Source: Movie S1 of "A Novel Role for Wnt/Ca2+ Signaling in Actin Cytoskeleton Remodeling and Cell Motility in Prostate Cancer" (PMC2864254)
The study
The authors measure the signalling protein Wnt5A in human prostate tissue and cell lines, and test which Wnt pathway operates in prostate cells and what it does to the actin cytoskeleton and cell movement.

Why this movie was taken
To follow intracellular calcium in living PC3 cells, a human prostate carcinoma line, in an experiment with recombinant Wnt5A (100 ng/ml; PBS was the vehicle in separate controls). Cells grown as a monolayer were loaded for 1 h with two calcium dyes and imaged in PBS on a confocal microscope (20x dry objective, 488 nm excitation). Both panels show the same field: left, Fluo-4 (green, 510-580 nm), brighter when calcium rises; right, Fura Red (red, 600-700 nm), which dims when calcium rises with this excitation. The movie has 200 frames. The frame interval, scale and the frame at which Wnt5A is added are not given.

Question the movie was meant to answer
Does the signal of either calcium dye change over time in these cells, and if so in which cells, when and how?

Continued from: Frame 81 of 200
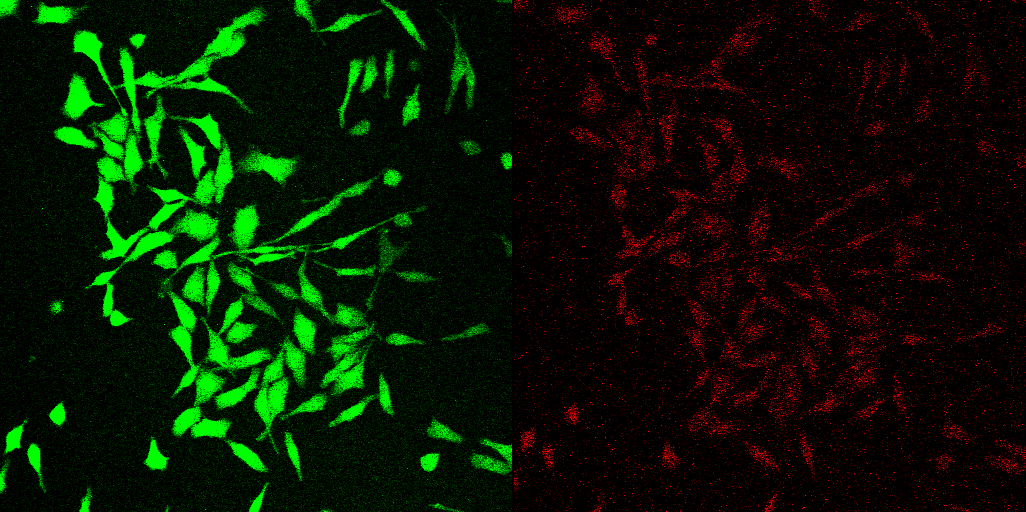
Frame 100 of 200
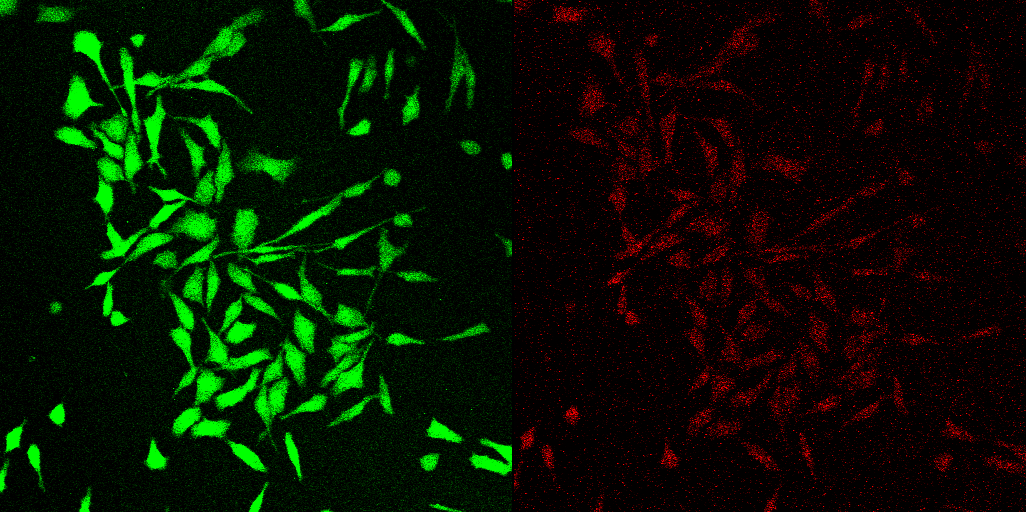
The PC3 population moves from sweeping recruitment to a sustained calcium response with fast cycling on top. The fall at 81 was a trough: by 84-87 the triangular cell, the spindle beyond the right margin and the lower right corner cells regain Fluo-4. Several unsaturated cells keep firing about every four frames, each with its own phase: a spindle in the upper right part of the lower group peaks near 87, 91, 95 and 100, the long spindle right of centre near 84, 88, 92 and 97. Two lower right spindles linked by a thin process instead peak together near 86, 90, 94 and 98, so calcium or IP3 may pass between this pair, though shared origin or a shared signal could also align them.

Cells along the top, the upper right group and the plump pair fade gradually to 100. Two top left corner cells and the polygonal cell beyond the upper ring lose Fluo-4 as their Fura Red strengthens, so calcium really falls there. Continued IP3 signalling with store recycling could sustain the rest; in later work, thapsigargin, which empties ER stores, abolished the Wnt5A-evoked rise in PC3 cells [PMC3861617]. Cell shapes hold.

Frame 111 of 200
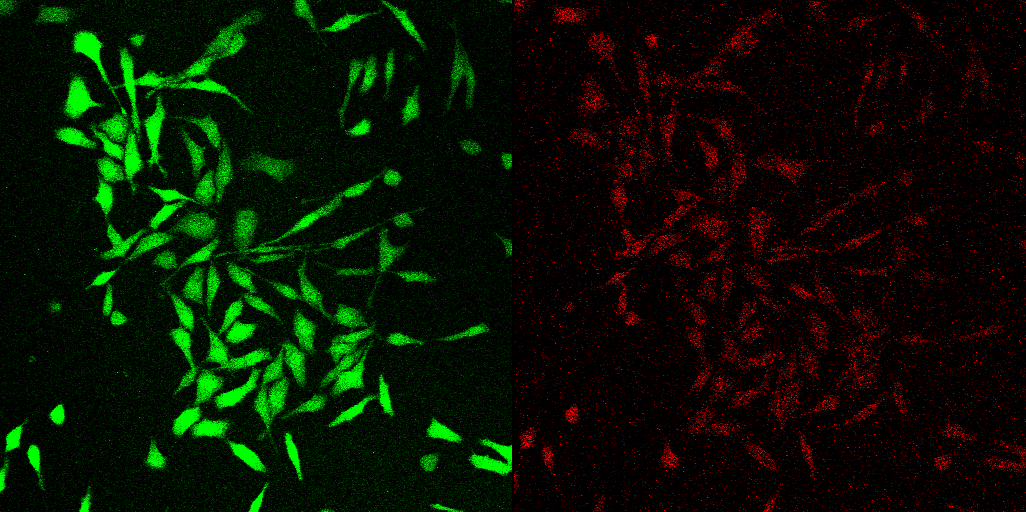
Calcium clearance slowly gains on release in much of the PC3 population, while a few cells keep cycling. The plump pair, the polygonal cell beyond the upper ring and several cells in the middle of the lower group lose Fluo-4 gradually from frame 100 to 111. The small rounded corner cell and the small isolated cell far left also fade. Fura Red recovers somewhat in the plump pair, which fits falling calcium better than a focus shift, though it is too noisy to exclude some Fluo-4 bleaching.

The short spindle at the lower right margin and the spindle linked to it still oscillate in step: both are high near 102-103, low at 105, high at 107, low at 109 and high again at 111. The spindle in the upper right part of the lower group peaks near 104 and 109, on its own timing. Repeated release therefore continues, probably from IP3-driven, partly refilled stores. Many left-margin cells remain at high Fluo-4, where display saturation could hide a small decline. This uneven decay probably reflects differing receptor desensitisation, IP3 breakdown or pump capacity. Cell shapes hold.

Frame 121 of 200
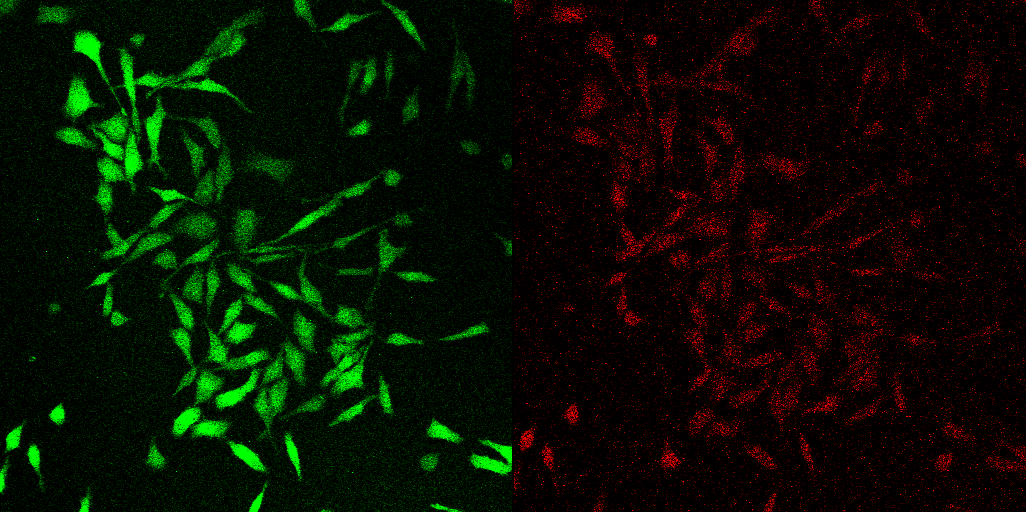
Calcium keeps falling slowly across most PC3 cells, while a few cells still cycle over this decline. A spindle in the upper right part of the lower group has low to moderate Fluo-4 at frame 111, is high at 113-114, low at 116, high again at 118-119 and low by 121. Its neighbours do not follow, so this is neither a focus shift nor a shared wave. A period of four to five frames suggests a regular loop of probably IP3-driven release and SERCA refilling inside that cell, which therefore still has usable stores. The two linked spindles at the lower right also keep their common rhythm, peaking together near 111, 115 and 119, but with shallower swings.

Elsewhere, cells in the upper right group, the polygonal cell beyond the upper ring, the plump pair and many lower-group cells dim gradually. Fura Red becomes clearer in a few left-margin cells as their Fluo-4 eases, which fits pumping outpacing release, though some Fluo-4 bleaching may add to the fall. Several cells along the bottom and in the lower corners stay high. Cell shapes hold.

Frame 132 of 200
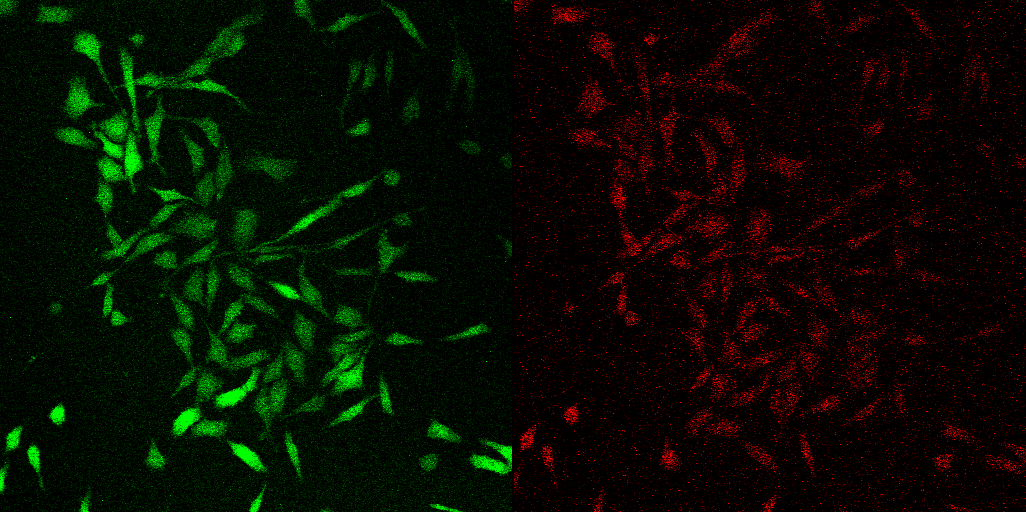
Calcium keeps draining from most PC3 cells, but the oscillating spindle in the upper right part of the lower group still keeps its rhythm. Its Fluo-4 is high near frame 122-123, lower at 125, high at 127-128, lower at 130 and high again at 131-132. With the earlier peaks at 113-114 and 118-119, this gives five peaks spaced four to five frames apart, while neighbouring cells only fade. A steady period suggests a stable, probably IP3-driven loop of release and SERCA refilling. The linked lower right spindles, by contrast, show only weak peaks near 123 and 128, so their oscillation is damping out.

Most of the lower group and the upper right group lose Fluo-4 gradually. Fura Red becomes clearer in several upper left cells, so falling calcium contributes there, whatever bleaching adds; in the polygonal cell beyond the upper ring both dyes now fall, so its further dimming is not a clear calcium signal. Decay remains cell-specific: at the bottom of the group one plump cell stays high while the cell touching it dims, probably reflecting different clearance or residual signalling. Cell shapes hold.

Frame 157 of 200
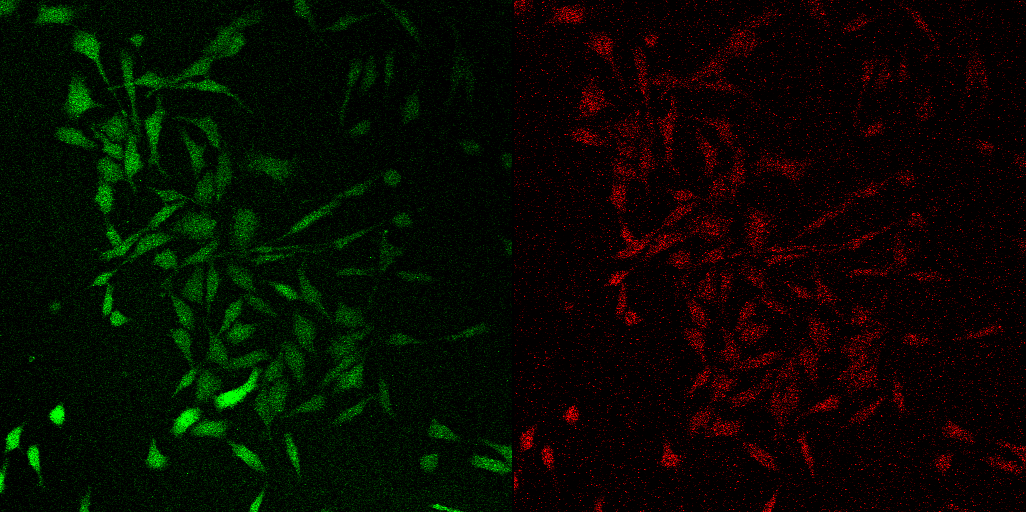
Calcium recovery spreads through nearly the whole PC3 population, as SERCA and plasma-membrane pumps probably continue to outpace weakening release. Fluo-4 falls gradually in the upper left cells that were still high, the long spindle right of centre, the triangular cell at the right margin and the polygonal cells at the lower right of the main group. Fura Red becomes clearer in the long spindle and many central cells, which supports falling calcium over bleaching or a focus shift alone, though bleaching may still add to the Fluo-4 loss.

One plump cell at the bottom of the group holds about 2.5 times its resting Fluo-4 with weak Fura Red, so its calcium probably stays raised. Several isolated cells in the lower left corner also level off at roughly twice rest while others return, so some residual calcium is likely there, although their Fura Red is nearly back. The oscillating spindle makes one more weak peak near 136, then stays raised without clear cycles and declines from about 150, so its release and refilling loop has probably stopped. Cell shapes hold.

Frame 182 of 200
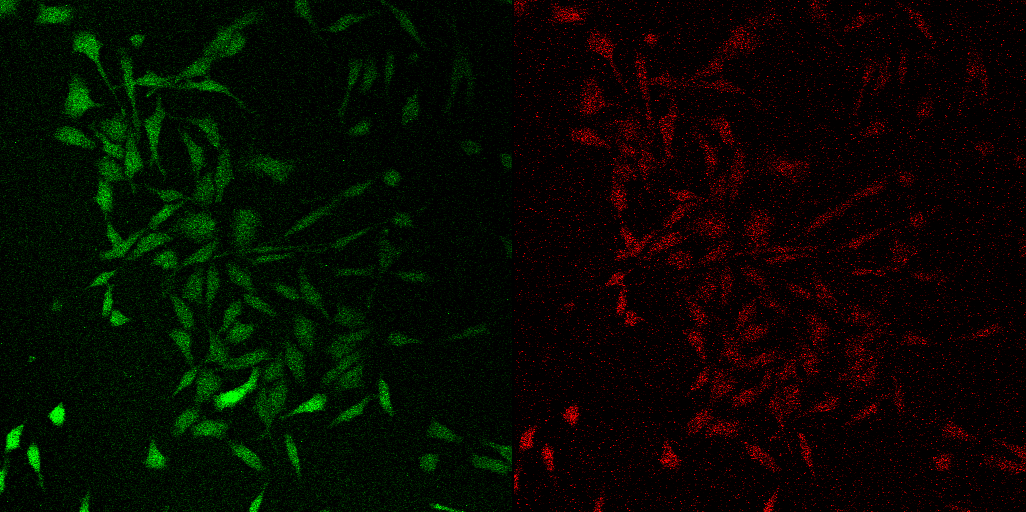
Two PC3 spindles near the lower right edge of the main group switch calcium release back on while most of the population has nearly finished recovering. Both are dim in Fluo-4 until about frame 168, rise over 169-173 to more than twice that level, then hold a plateau to 182 without cycling. Fura Red weakens in the outer one, supporting a real rise. The spindle between them, linked to the outer one by a thin process, rises by about half, one or two frames later. This local cluster argues against a focus shift and fits a shared local stimulus or weak coupling between neighbours; the cells could also have recrossed threshold separately. A plateau rather than spikes suggests release or entry balanced by pumping.

At the bottom of the group, one plump cell keeps high Fluo-4, while the bright cell below and to its left returns to rest, consistent with clearance overtaking release or entry. The long spindle still loses Fluo-4. In most other cells both dyes now fade together, more toward the right side, so illumination, focus or bleaching explains that drift better than calcium. Cell shapes hold.

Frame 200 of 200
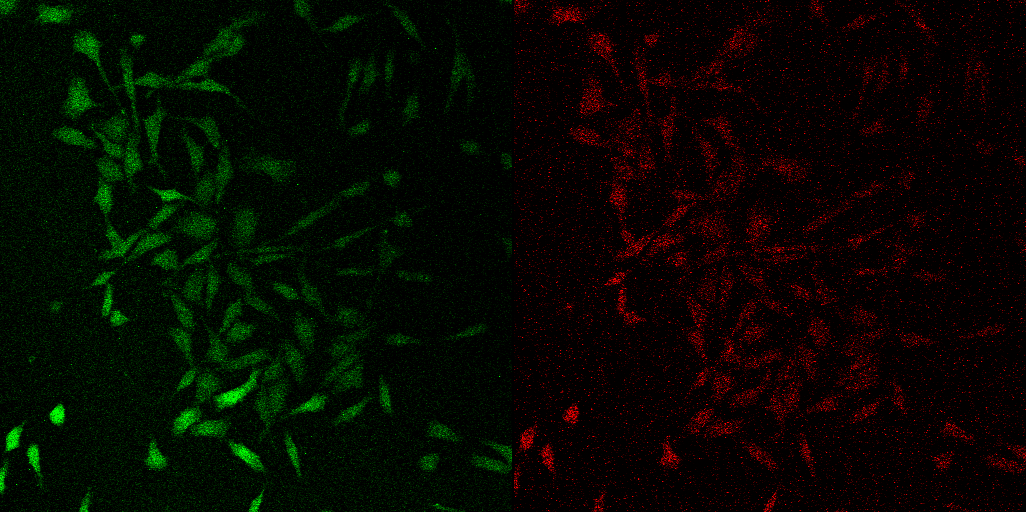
Sporadic calcium release continues in a few PC3 cells to the end of the movie, after most of the population has settled. A spindle at the bottom of the main group rises from about 185, peaks at 188 at over twice its earlier Fluo-4, then eases but stays above its level at 182. A spindle on the left, between the upper and lower groups, doubles abruptly at 190-192 and stays high to 200, with some loss of Fura Red. The plump cell at the group's lower left rises from about 192 and stays raised, while the cell touching it hardly changes. A branched thin cell at upper right also brightens moderately.

These separate times and sites rule out a second sweep or a focus shift, and fit individual cells recrossing threshold from refilled stores, probably through residual IP3. The bottom plump cell and several lower left corner cells still hold about twice their resting Fluo-4. In the others both dyes fall together over this interval, most on the right, so their dimming is mainly optical.

Both dyes therefore support a spreading, then cell-autonomous calcium response, but without the addition time or a control here, this movie cannot assign it to Wnt5A. Cell shapes show no clear change.

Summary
Resting PC3 cells keep cytosolic calcium low by pumping it into the ER and out of the cell. Receptor signals can release stored calcium through IP3, and the pumps then clear it. For about 50 frames the population stayed near baseline, apart from isolated transients in three cells (peaks at frames 2, 9 and 36) and a slow climb in one left-margin cell from about 43. From 53-67 Fluo-4 rose through the upper left cells, and the response then swept down and rightward, reaching the lower right by 74-75 and the last right-margin cells by 77-78. Cells across open gaps joined, so the trigger probably travelled through the medium. Behind the front many cells fired repeatedly, every three to five frames and mostly out of step, fitting cell-autonomous, probably IP3-driven release and refilling. Two linked spindles cycled together. The response held to about 100, half-decayed near 118 in the typical cell, and ended for most by about 165. The last rhythmic spindle stopped near 136. A few cells rose again after 169, and some lower left cells stayed at about twice rest. Cell shapes did not clearly change.

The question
Yes, both dyes change. Fluo-4 answers clearly: nearly every cell rises, from the upper left at 53-67 to the lower right at 74-78, to at least three times rest in the typical cell (saturation hides the true peak), then most decline (compare 1, 71, 77, 111 and 165). Single cells also fire at 2, 9 and 36, and some again after 169. Fura Red supports this: averaged over cells, it drops by about a fifth within one or two frames of each cell's own Fluo-4 rise, while unrecruited cells lose only about a tenth. Its partial recovery in several cells from about 100 to 157 also fits. After about 160 both dyes fade together, more on the right, so that late loss is optical or bleaching. The movie cannot show whether Wnt5A caused the response, because the addition time and a control are missing.

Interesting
1. Delays vary: right-margin cells fired at 77, after cells farther out. Receptor number, IP3 build-up or release threshold may differ. The delay is clear, its cause uncertain. Repeat the addition under uniform perfusion, image Frizzled and ROR2 in the same cells, and uncage IP3 to test thresholds.

2. Many cells cycled with their own phase; one spindle made 15 peaks at four to five frames between 74 and 136. Two spindles joined by a process instead kept nearly identical rhythm from 77 to about 128. I am sure of the rhythm, less sure of the mechanism. ER stores are a good candidate, since thapsigargin abolished the Wnt5A-evoked rise in PC3 cells in later work [PMC3861617]. Image faster, block phospholipase C or IP3 receptors, and cut or uncouple the linked pair to test gap junctions.

3. The front crossed open gaps, which could mean arriving ligand, released ATP or mechanical disturbance. In a later, closely similar PC3 assay, dye added to an unstirred dish spread at about 23 µm/s and the calcium wave crossed the dish [PMC3861617], so delivery alone could make a sweep; the frame interval and scale needed for comparison are missing here. Scraping PC3 monolayers also starts waves, ATP-dependent in A549 cells [PMC2857883]. Add tracer dye with Wnt5A, try apyrase or P2Y blockers, and compare vehicle addition. Reversing the flow should reverse the sweep if delivery sets its direction.

